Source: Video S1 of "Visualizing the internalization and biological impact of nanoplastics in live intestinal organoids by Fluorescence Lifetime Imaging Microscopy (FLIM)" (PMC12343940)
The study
The authors grow small intestinal organoids from adult stem cells (pig and mouse), expose them to small model plastic particles doped with a deep-red fluorescent dye, and use live confocal and fluorescence lifetime microscopy to study how the particles interact with the gut epithelium.

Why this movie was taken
It views one particle type together with a lysosome dye in live organoids. Magenta is NP B, a negatively charged PMMA-based particle (about 81 nm by electron microscopy). Cyan is LysoSensor Green, used to label lysosomes. The organoids are probably pig; the caption does not state species, apical-out or basal-out topology, or particle dose and exposure time (the usual loading was 10 µg/mL for 18-24 h). Single panel, fluorescence intensity only, no lifetime colours. 34 frames, about 2.6 s apart, about 1.5 min in total; clock at top right. Field 76 x 76 µm; scale bar 10 µm.

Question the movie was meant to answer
Where is the particle signal relative to the LysoSensor signal, and does either change position over this time?

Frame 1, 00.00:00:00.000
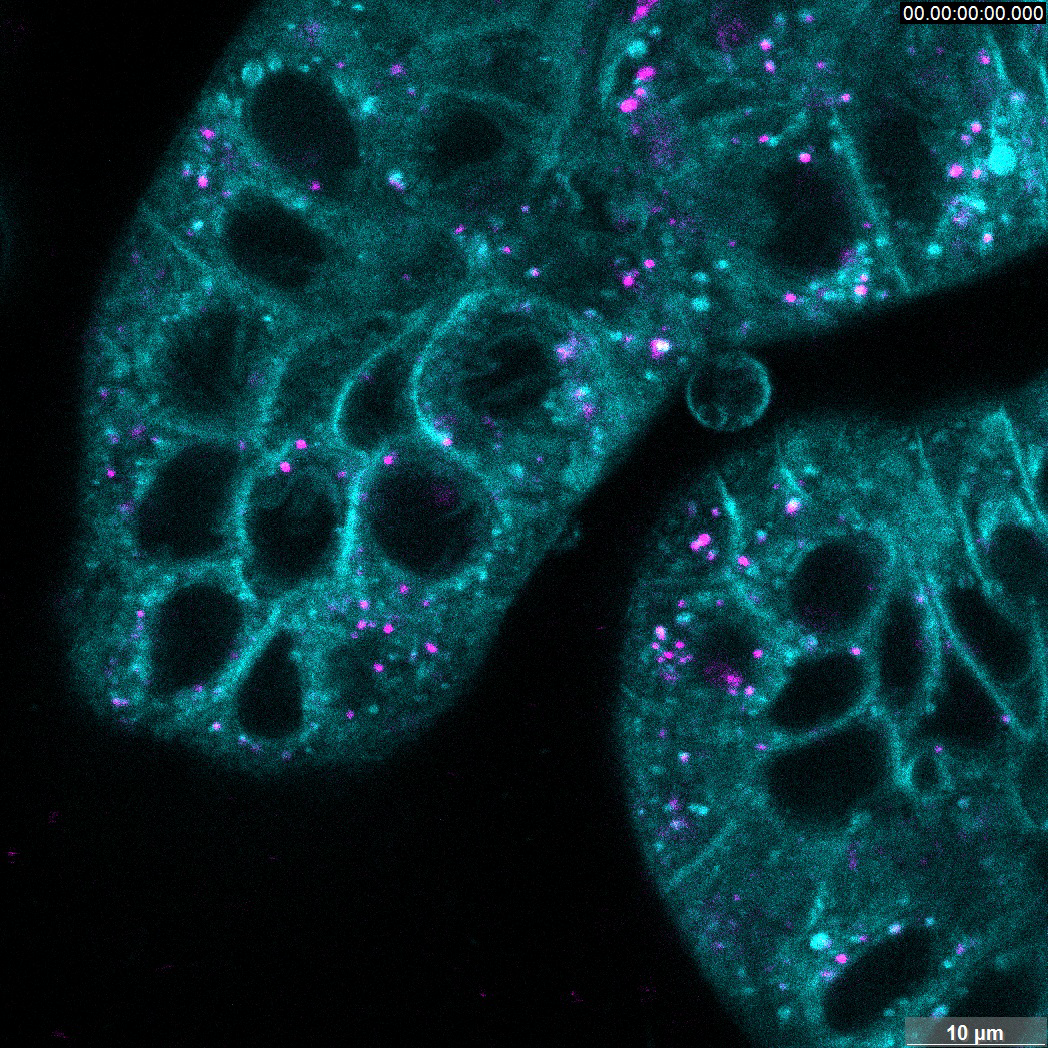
Two neighbouring lobes of intestinal epithelium, probably from the same or adjacent organoids, have NP B inside or closely against their cells, and much of it does not coincide with strong LysoSensor signal. Gut epithelial cells are known to take up particles of this size by endocytosis and pass them through endosomes to lysosomes, whose proton pumps keep the lumen acidic. LysoSensor accumulates in such compartments, so the movie asks whether NP B shares them and whether either moves over about 90 s.

The cells look structurally intact: tightly packed, with dark, dye-excluding nuclei and smooth outer borders. LysoSensor marks small bright vesicles, but also the cytoplasm and cell boundaries, so overlap with this diffuse signal does not show lysosomal delivery. NP B forms discrete spots around nuclei and toward the lobe edges, with little in the surrounding medium. Some spots coincide with LysoSensor-bright vesicles; many do not. Those could sit in less acidic endosomes, in lysosomes that retain little dye, or at cell surfaces. Spots several hundred nanometres wide cannot be counted as single 81 nm particles, because blur enlarges them; some are probably clusters or loaded vesicles. A membrane-bounded sphere about 6 µm wide between the lobes is possibly a bleb or shed cell fragment.

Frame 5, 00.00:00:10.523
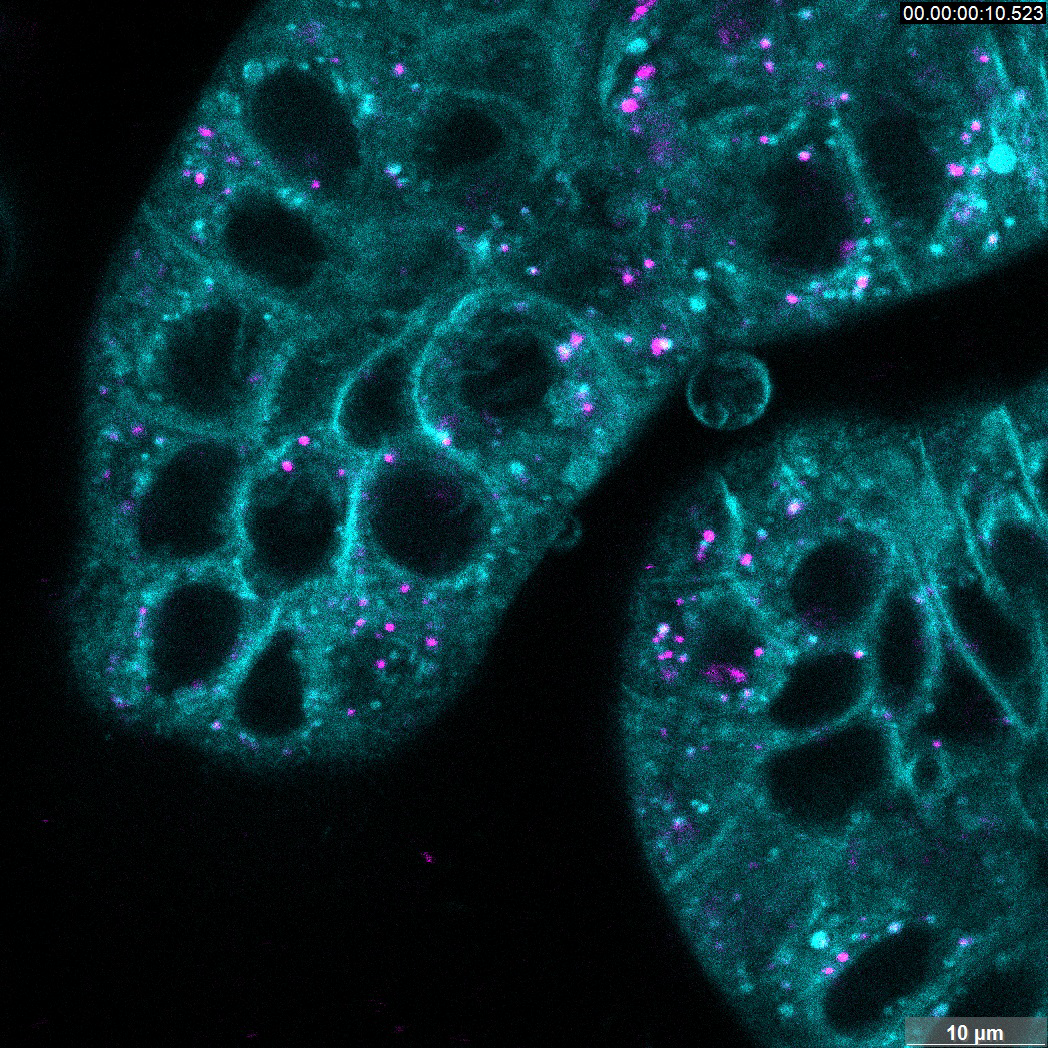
The cells appear to hold most of their NP B in confined, probably vesicular, compartments that are jostled locally rather than carried far. Over about 10 s most spots stay beside the same nuclei and borders, shifting by roughly half a micrometre or less. In the medium, by contrast, NP B appears as brief streaks at a new place in each frame, as expected of freely diffusing particles. The confined spots could be in vesicles held by cytoskeleton and crowded cytoplasm, though some surface-bound particles would look similar.

Within the second lobe, a compact NP B cluster resolves into a round spot with a trailing part, suggesting neighbouring compartments rearranging. Near the sphere, NP B and a LysoSensor-bright vesicle first overlap, then lie side by side, so that overlap probably reflected close neighbours rather than one shared lumen. Focus drift or a delay between channels could contribute. No delivery into acidic vesicles is evident, and the sphere stays put, perhaps tethered.

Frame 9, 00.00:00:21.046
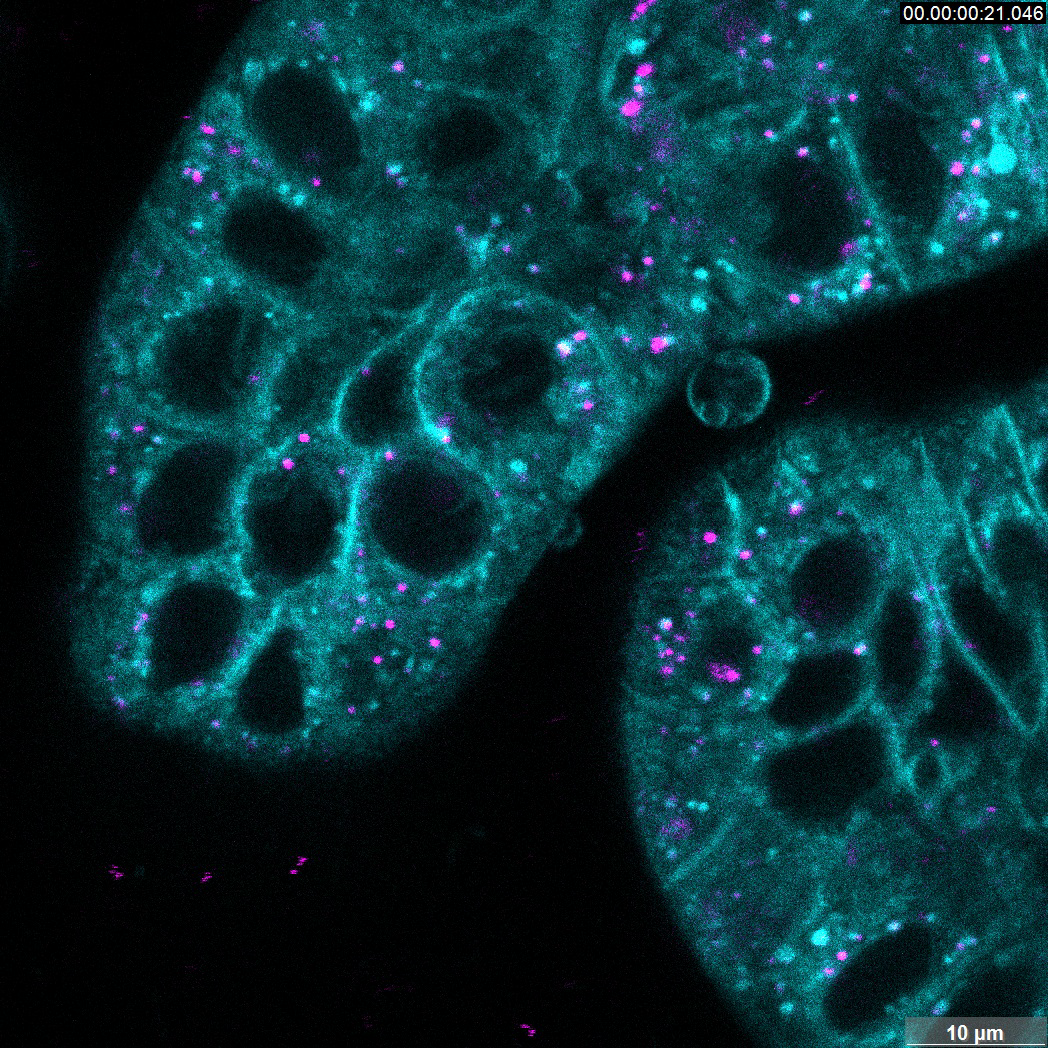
The cells are still holding most NP B in confined compartments: most spots beside the nuclei shift by only a few tenths of a micrometre. One spot near the second lobe's edge is an exception. Between about 13 and 21 s it travels just over 1 µm toward a dim LysoSensor-marked vesicle, ending roughly half a micrometre away. A motor could have pulled it, though random wandering could also cover this distance. Nearby, the trailing NP B part fades while its round neighbour gets no brighter, so it more probably left the focal plane than fused. The irregular NP B patch keeps changing outline, as would several jostling vesicles or mobile particles inside a larger endosome.

In the same lobe, a few NP B spots stay overlapped with LysoSensor-bright vesicles throughout. This persistence makes a shared acidic compartment more likely there, but does not prove it. The pair near the sphere stays mostly side by side, supporting separate compartments. Free NP B now also appears as broken streaks in the cleft between the lobes, so particles can reach those surfaces, but no uptake is visible.

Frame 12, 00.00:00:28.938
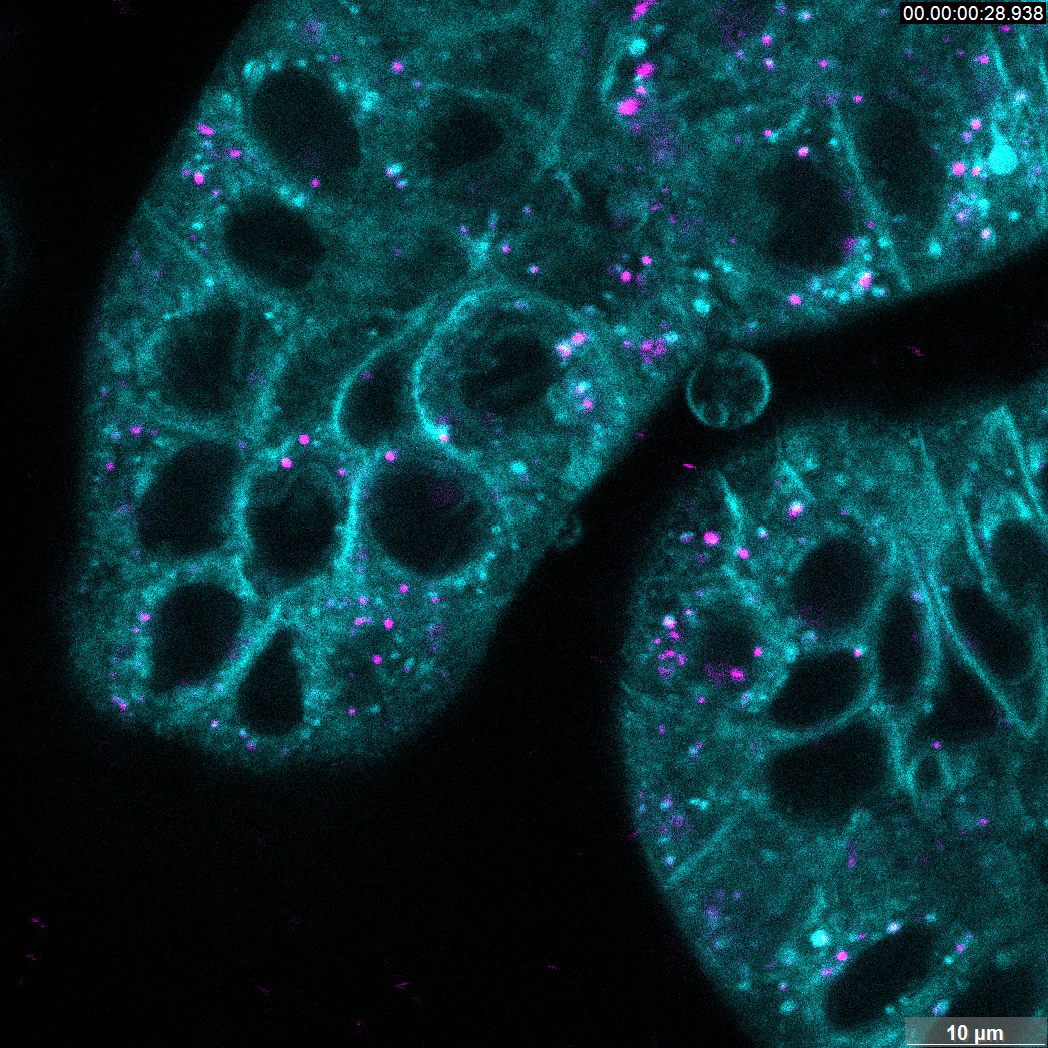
The cells keep most NP B locally confined, but two NP B-rich sites change internally within seconds. Beside the sphere, the first lobe's NP B cluster stays compact until the last few seconds, then becomes a dimmer, grainy patch nearly 2 µm wide without leaving its place. Several packed vesicles may have separated, or particles may be moving inside one larger compartment. A focus shift is less likely, because neighbouring spots stay sharp, but vertical movement of this cluster alone is possible. Release into the cytosol cannot be inferred. In the second lobe, the irregular patch resolves into a round spot beside a fainter, diffuse part. LysoSensor does not visibly rise at either site, so these changes give no sign of acidification.

The NP B spot that approached a LysoSensor-marked vesicle near the second lobe's edge now coincides with it: their peaks close from about half a micrometre to roughly 0.1 µm, as the vesicle brightens. This may be docking or fusion with an acidic compartment, but two vesicles stacked at different depths would look the same. Elsewhere, several NP B spots remain overlapped with LysoSensor-bright vesicles.

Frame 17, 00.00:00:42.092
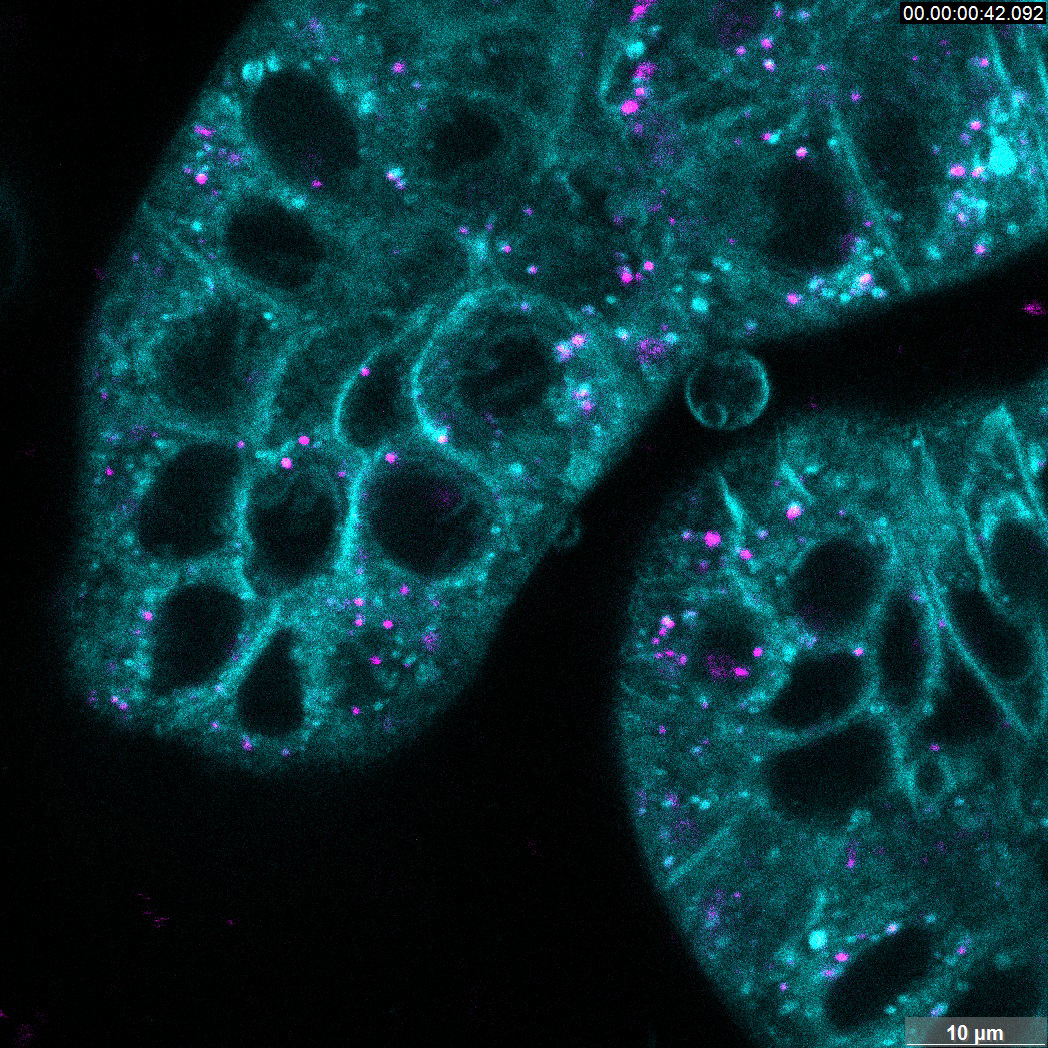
The cells still hold most NP B in local compartments, and the dispersed state of two NP B-rich sites outlasts a momentary flicker. Beside the sphere, the first lobe's grainy patch stays nearly 2 µm wide throughout but becomes still fainter until about 39 s, partly as a loose ring, then starts to brighten at 42 s. In the second lobe, the diffuse part beside the round spot becomes a clearer grainy patch of similar size. Both could be larger endosomes with particles moving inside, or groups of small vesicles. Neither gains visible LysoSensor signal, so delivery into an acidic lumen is not supported there.

Near the second lobe's edge, NP B spots shuffle into a loose arc about 3 µm long, as jostling vesicles would, and the newly overlapped NP B spot stays with its LysoSensor-marked vesicle. Deeper in this lobe, beside an existing dye-excluding ring, a second dark, rounded profile deepens and reaches about 1.5 µm. It could be a swelling vacuole or macropinosome, or an existing structure rising into focus. The sphere encloses a small membrane-like ring but no evident NP B, consistent with a bleb or cell fragment.

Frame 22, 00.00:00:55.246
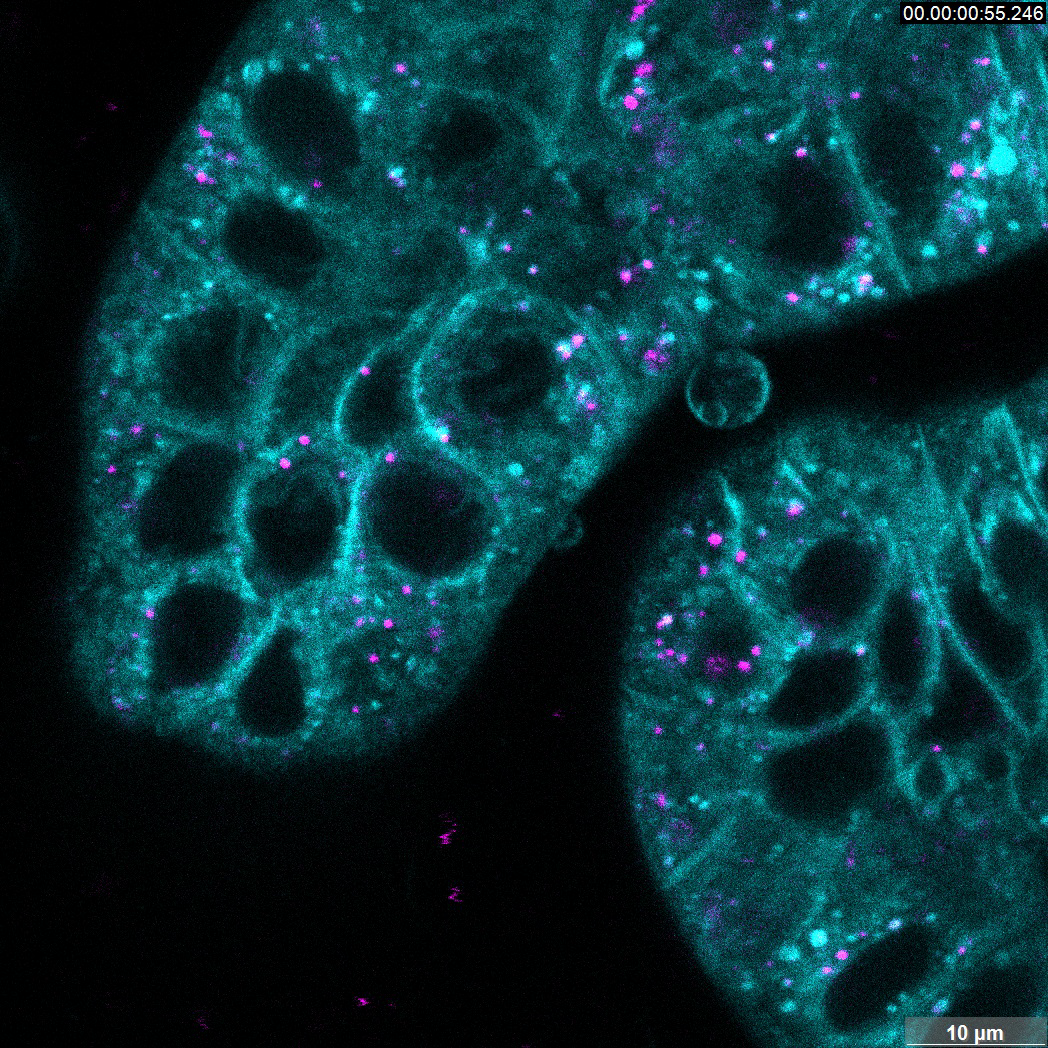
The cells keep NP B locally confined, and the two grainy sites now behave differently. Beside the sphere, the first lobe's patch starts to gather: it narrows and brightens within the first 5 s, drifts roughly half a micrometre toward the lobe edge, and has a distinct denser core from about 50 s. The dispersal is therefore at least partly reversible. Particles shifting within one larger endosome, or small vesicles regrouping, could explain this, as could vertical movement. LysoSensor-bright vesicles lie against this patch but do not fill it. In the second lobe, the grainy patch persists while the gap to its round neighbour widens from about 1.5 to 2 µm, favouring separate compartments.

The dark, rounded profile deeper in the second lobe keeps enlarging, to about 1.8 µm, and its LysoSensor-marked rim becomes clearer. Swelling or gradual entry into the focal plane would both do this.

Beside the large rounded cell profile in the first lobe, an NP B spot becomes distinguishable at the edge of a LysoSensor-bright vesicle, so part of that overlap was probably close packing. Free NP B again crosses the cleft and medium as brief streaks, with no visible uptake.

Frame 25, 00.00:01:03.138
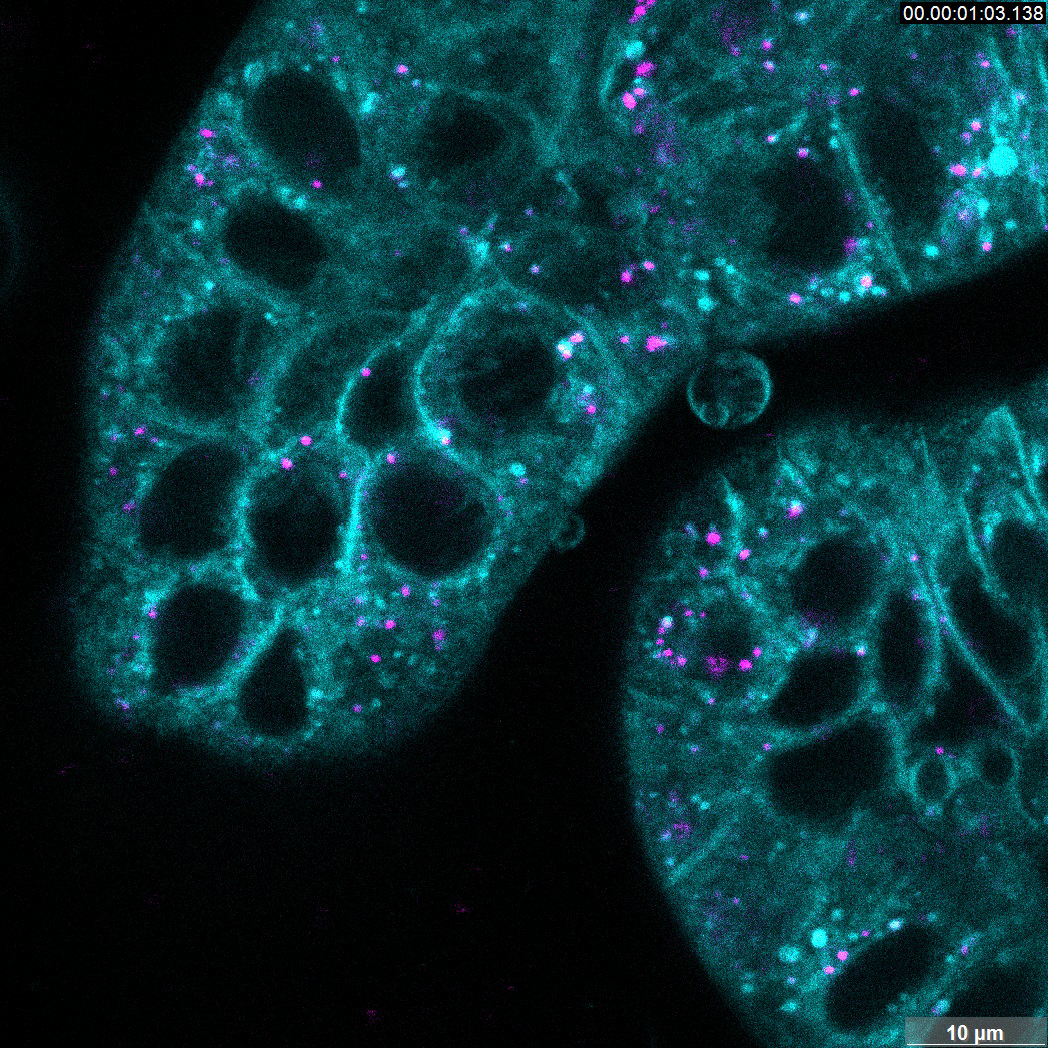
The cells still confine most NP B, but the compartment or vesicle group beside the sphere has now re-compacted. Its grainy patch stays in place for the first few seconds while becoming somewhat denser. In the last 2.6 s it becomes a tight, bright spot about 1 µm farther into the first lobe, while a small NP B neighbour barely moves, so whole-lobe drift is unlikely. This supports reversible dispersal, over about half a minute. Vesicles may have regrouped, perhaps pulled by a motor, or particles may have gathered within one endosome. Vertical movement could also bring a different part of the group into focus.

The compact spot lies close to where LysoSensor-bright vesicles sat beside the patch, but LysoSensor does not clearly rise with it, so fusion with a lysosome is not shown. In the second lobe, the grainy patch and its round neighbour remain separate, and the nearby spots keep curving around a darker, rounded cell region. Spots overlapping LysoSensor-bright vesicles mostly stay paired.

